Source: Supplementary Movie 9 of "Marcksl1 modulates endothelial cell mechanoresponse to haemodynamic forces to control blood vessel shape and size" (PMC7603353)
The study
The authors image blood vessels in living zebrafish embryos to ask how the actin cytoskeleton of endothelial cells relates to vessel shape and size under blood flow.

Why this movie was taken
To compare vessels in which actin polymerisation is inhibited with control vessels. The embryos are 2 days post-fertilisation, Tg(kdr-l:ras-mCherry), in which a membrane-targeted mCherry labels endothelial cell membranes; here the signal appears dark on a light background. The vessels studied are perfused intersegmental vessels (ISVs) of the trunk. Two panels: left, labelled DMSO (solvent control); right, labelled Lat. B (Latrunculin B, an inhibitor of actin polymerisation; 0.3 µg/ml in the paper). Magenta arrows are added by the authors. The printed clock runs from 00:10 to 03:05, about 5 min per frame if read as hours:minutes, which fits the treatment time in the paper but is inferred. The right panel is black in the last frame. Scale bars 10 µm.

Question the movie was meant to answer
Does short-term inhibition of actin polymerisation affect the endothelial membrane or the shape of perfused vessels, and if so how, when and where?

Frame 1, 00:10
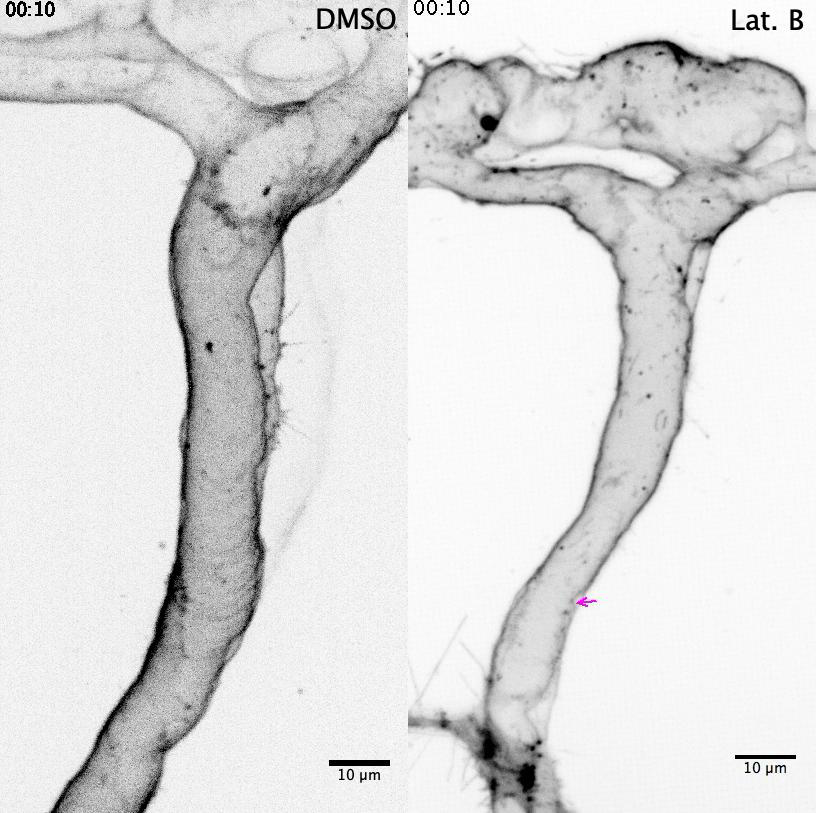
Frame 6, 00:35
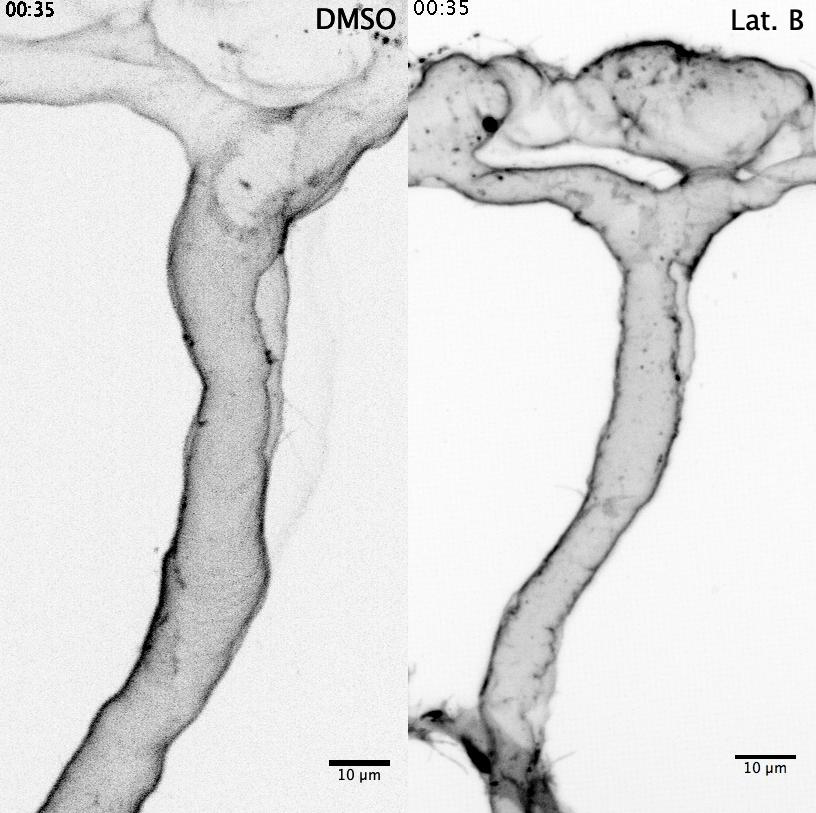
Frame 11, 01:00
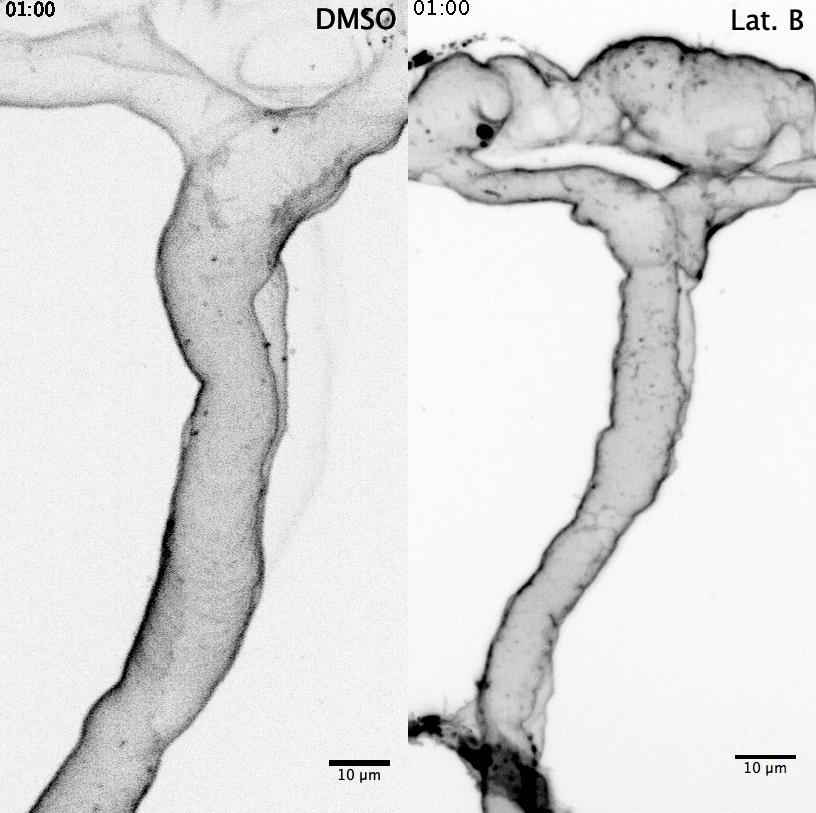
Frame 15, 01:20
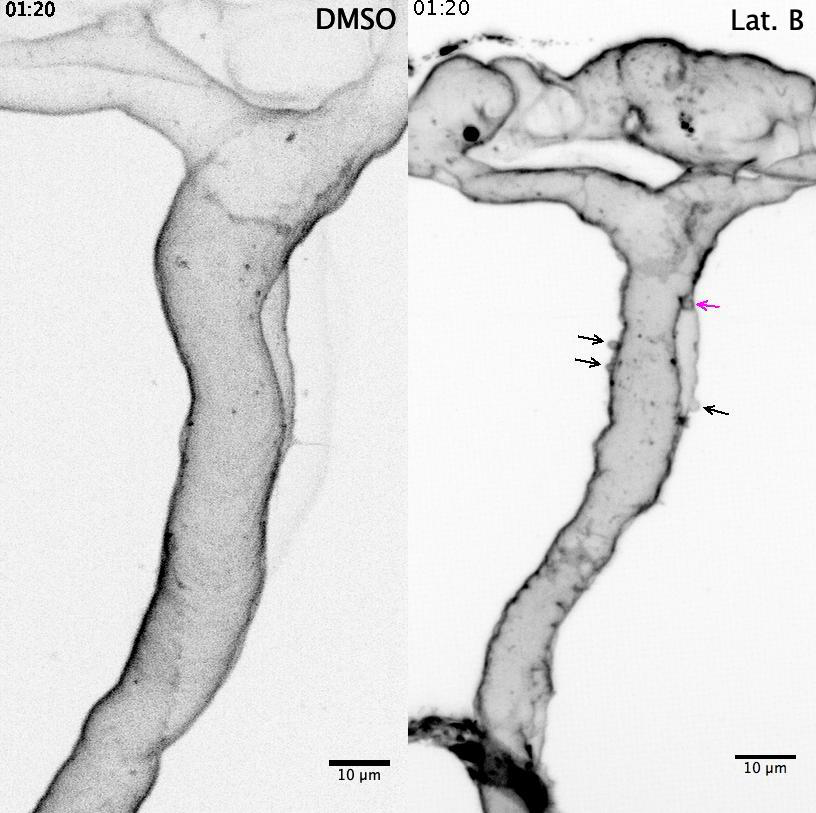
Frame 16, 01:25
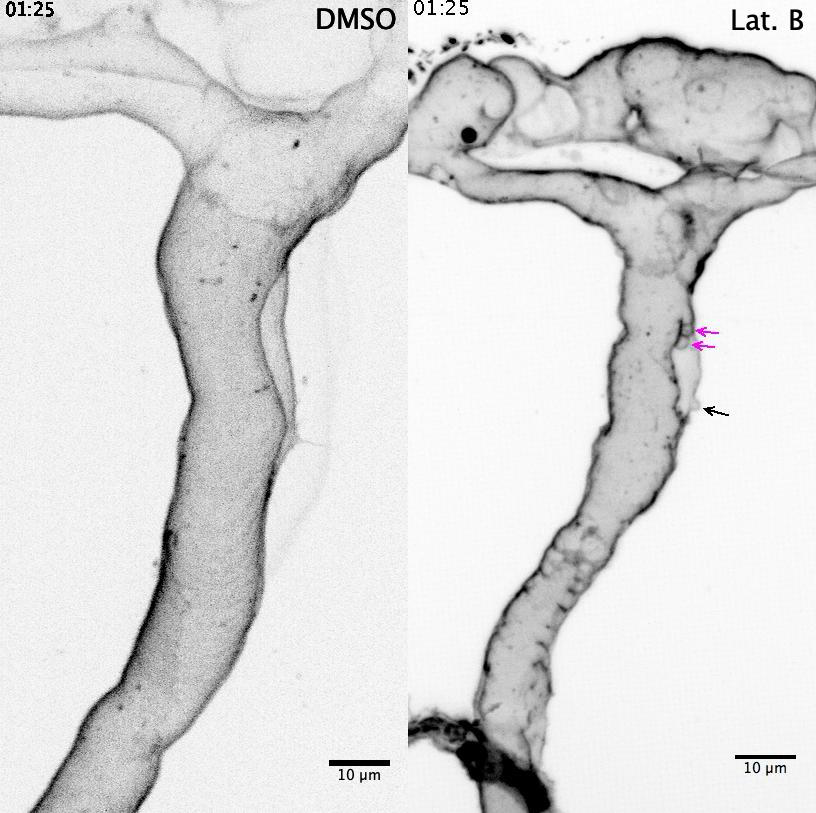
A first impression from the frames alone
The treated cell body shifts ventrally along the wall although actin renewal is inhibited. Seen: the compartment begins close to the dorsal junction. Its ventral tip advances until about 01:30 and then stays near one level, while its dorsal end follows later, so by 02:40 the whole compartment lies clearly further ventral. The control compartment keeps its dorsal end near the neck and mainly changes in length and thickness. Inference: the nucleus or cell body could be dragged by flow once cortical anchoring weakens, could be moved by microtubules, or could migrate on residual actin. An alternative is that one pocket closes while another opens. In established work, endothelial cells orient and migrate in relation to flow using actin, so the shift would test how much dynamic actin is needed to hold position.

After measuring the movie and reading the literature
A cell bulge moves down a drug-treated vessel
In one zebrafish vessel treated with an actin-blocking drug, a thick part of the wall that is probably a cell body moved about 20 µm down the vessel in under three hours, but similar bulges also moved in two of two untreated vessels (about 9 µm down and about 3–6 µm up), so the movement is real but not shown to be caused by the drug.

What could not be tested comes first: there is no nuclear or junction marker, flow direction is unknown, and there is one Latrunculin B vessel and one DMSO vessel. The cause of the movement is therefore open.

The pale compartment lies between the luminal and outer membranes of the vessel wall, where an endothelial nucleus and its cytoplasm would be expected. That identity is inferred.

In 1 of 1 Latrunculin B vessels the compartment travels ventrally. On the straightened wall it is one continuous diagonal band. Between the first and last four frames its dorsal end moves 19.6 µm and its ventral end 21.1 µm. The ventral tip leads and levels off near 01:35; the dorsal end follows, as the first reader wrote. Movement is uneven: a retreat of about 4.5 µm between frames 6 and 9, then a fast step at frames 14–18, while apical blebs fill the dorsal end. Drift along the vessel is below half a micrometre.

The control comparison weakens the finding. The DMSO compartment does not stay at the neck: both ends move about 9 µm ventrally. In the untreated vessel of Movie 2 the compartment moves 3–6 µm dorsally in three hours. So 2 of 2 control bulges move, in opposite directions. The treated one went two to three times farther than its control, which one vessel each cannot turn into a drug effect. CK666 shows no clear shift by eye, but over only 20 minutes.

The best reading is ordinary endothelial movement continuing under partial actin inhibition (about 55%). Dark features at the neck also descend, but only about 7–13 µm and perhaps in a neighbouring cell, so movement of the whole cell is not shown. Local reshaping of the pocket, drag by flow and nuclear movement within a fixed cell all remain possible.

The source paper uses this experiment to show and count blebs. Fig. 7b shows the same vessel without marking or measuring the compartment; its '100 min' panel looks like the movie's 01:20 frame, probably a label slip, judged by eye.

The nearest paper I opened reports that sprouting zebrafish endothelial cells keep migrating, more slowly, in low-dose Latrunculin B; another shows migration along perfused venous vessels without drug. What is left is one example in a vessel already carrying flow. Seven searches did not find that combination, so it is a modest lead needing markers and replicate vessels.

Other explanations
1) The wall cleft or cytoplasm is reshaped, one part closing while another opens, without a nucleus moving (about 22%). For: only membranes are labelled; apical blebs fill the dorsal end just as it jumps from 299 to 353 px in 15 min (frames 15–18); strip length varies from about 53 to 110 px. Against: no second pocket appears and the compartment persists for 2.6 h.
2) Weakened anchoring lets flow or pressure drag the cell body (about 13%). For: larger travel than control and a fast step during blebbing. Against: flow direction unknown; the compartment retreats at frames 6–9; a control moves too. Untested.
3) Microtubule-driven nuclear displacement inside a stationary cell (about 7%). For: the neck features descend less than the compartment. No direct test.
4) Stage drift, rotation or tissue growth (about 3%). Against: 0.4 µm drift along y and level wall bands.

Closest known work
PMC11841990 (opened at passages; eLife 2025), nearest: restates Phng et al. 2013, that zebrafish ECs in low-dose Lat B still migrate directionally at reduced speed, and adds aquaporin-driven water inflow. Same: ISV endothelial cells, Lat B, movement persists. Differs: sprouting tip cells at 20–28 hpf in 0.08 µg/ml (0.8 in a legend), not a perfused vessel at 2 dpf in 0.3 µg/ml.
PMC6294260 (opened at passages; Nat Commun 2018): ECs migrate upstream in perfused venous ISVs and show no directed migration in arterial ISVs. Same: movement along perfused ISVs. Differs: no actin drug.
PMC6119192 (abstract only): actin-based junctional lamellipodia drive EC rearrangement in vivo. PMC8318303 (abstract only): EC nucleus migration in vein pruning. PMC3798183 (abstract only): nucleus as flow-direction sensor in vitro.
Left as new: one example of such movement in an already perfused ISV under Lat B.

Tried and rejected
Brightness-threshold segmentation failed in many frames (arrows, lumen, filopodia) and was discarded. A dynamic-programming trace produced no output, and a check failed for lack of its file. The ridge-based centroid followed the compartments in the main movie but took a false lower object (y>510) in 11 of 37 Movie 2 samples, so only the strip edges of a check are used for Movie 2. Stage drift rejected. Vessel type and flow direction could not be read from the vessel base. 'Control compartment stays at the neck' rejected. My first draft used the descending neck features as support for whole-cell movement; they move less than the compartment, so I lowered that reading from 65% to 55%.

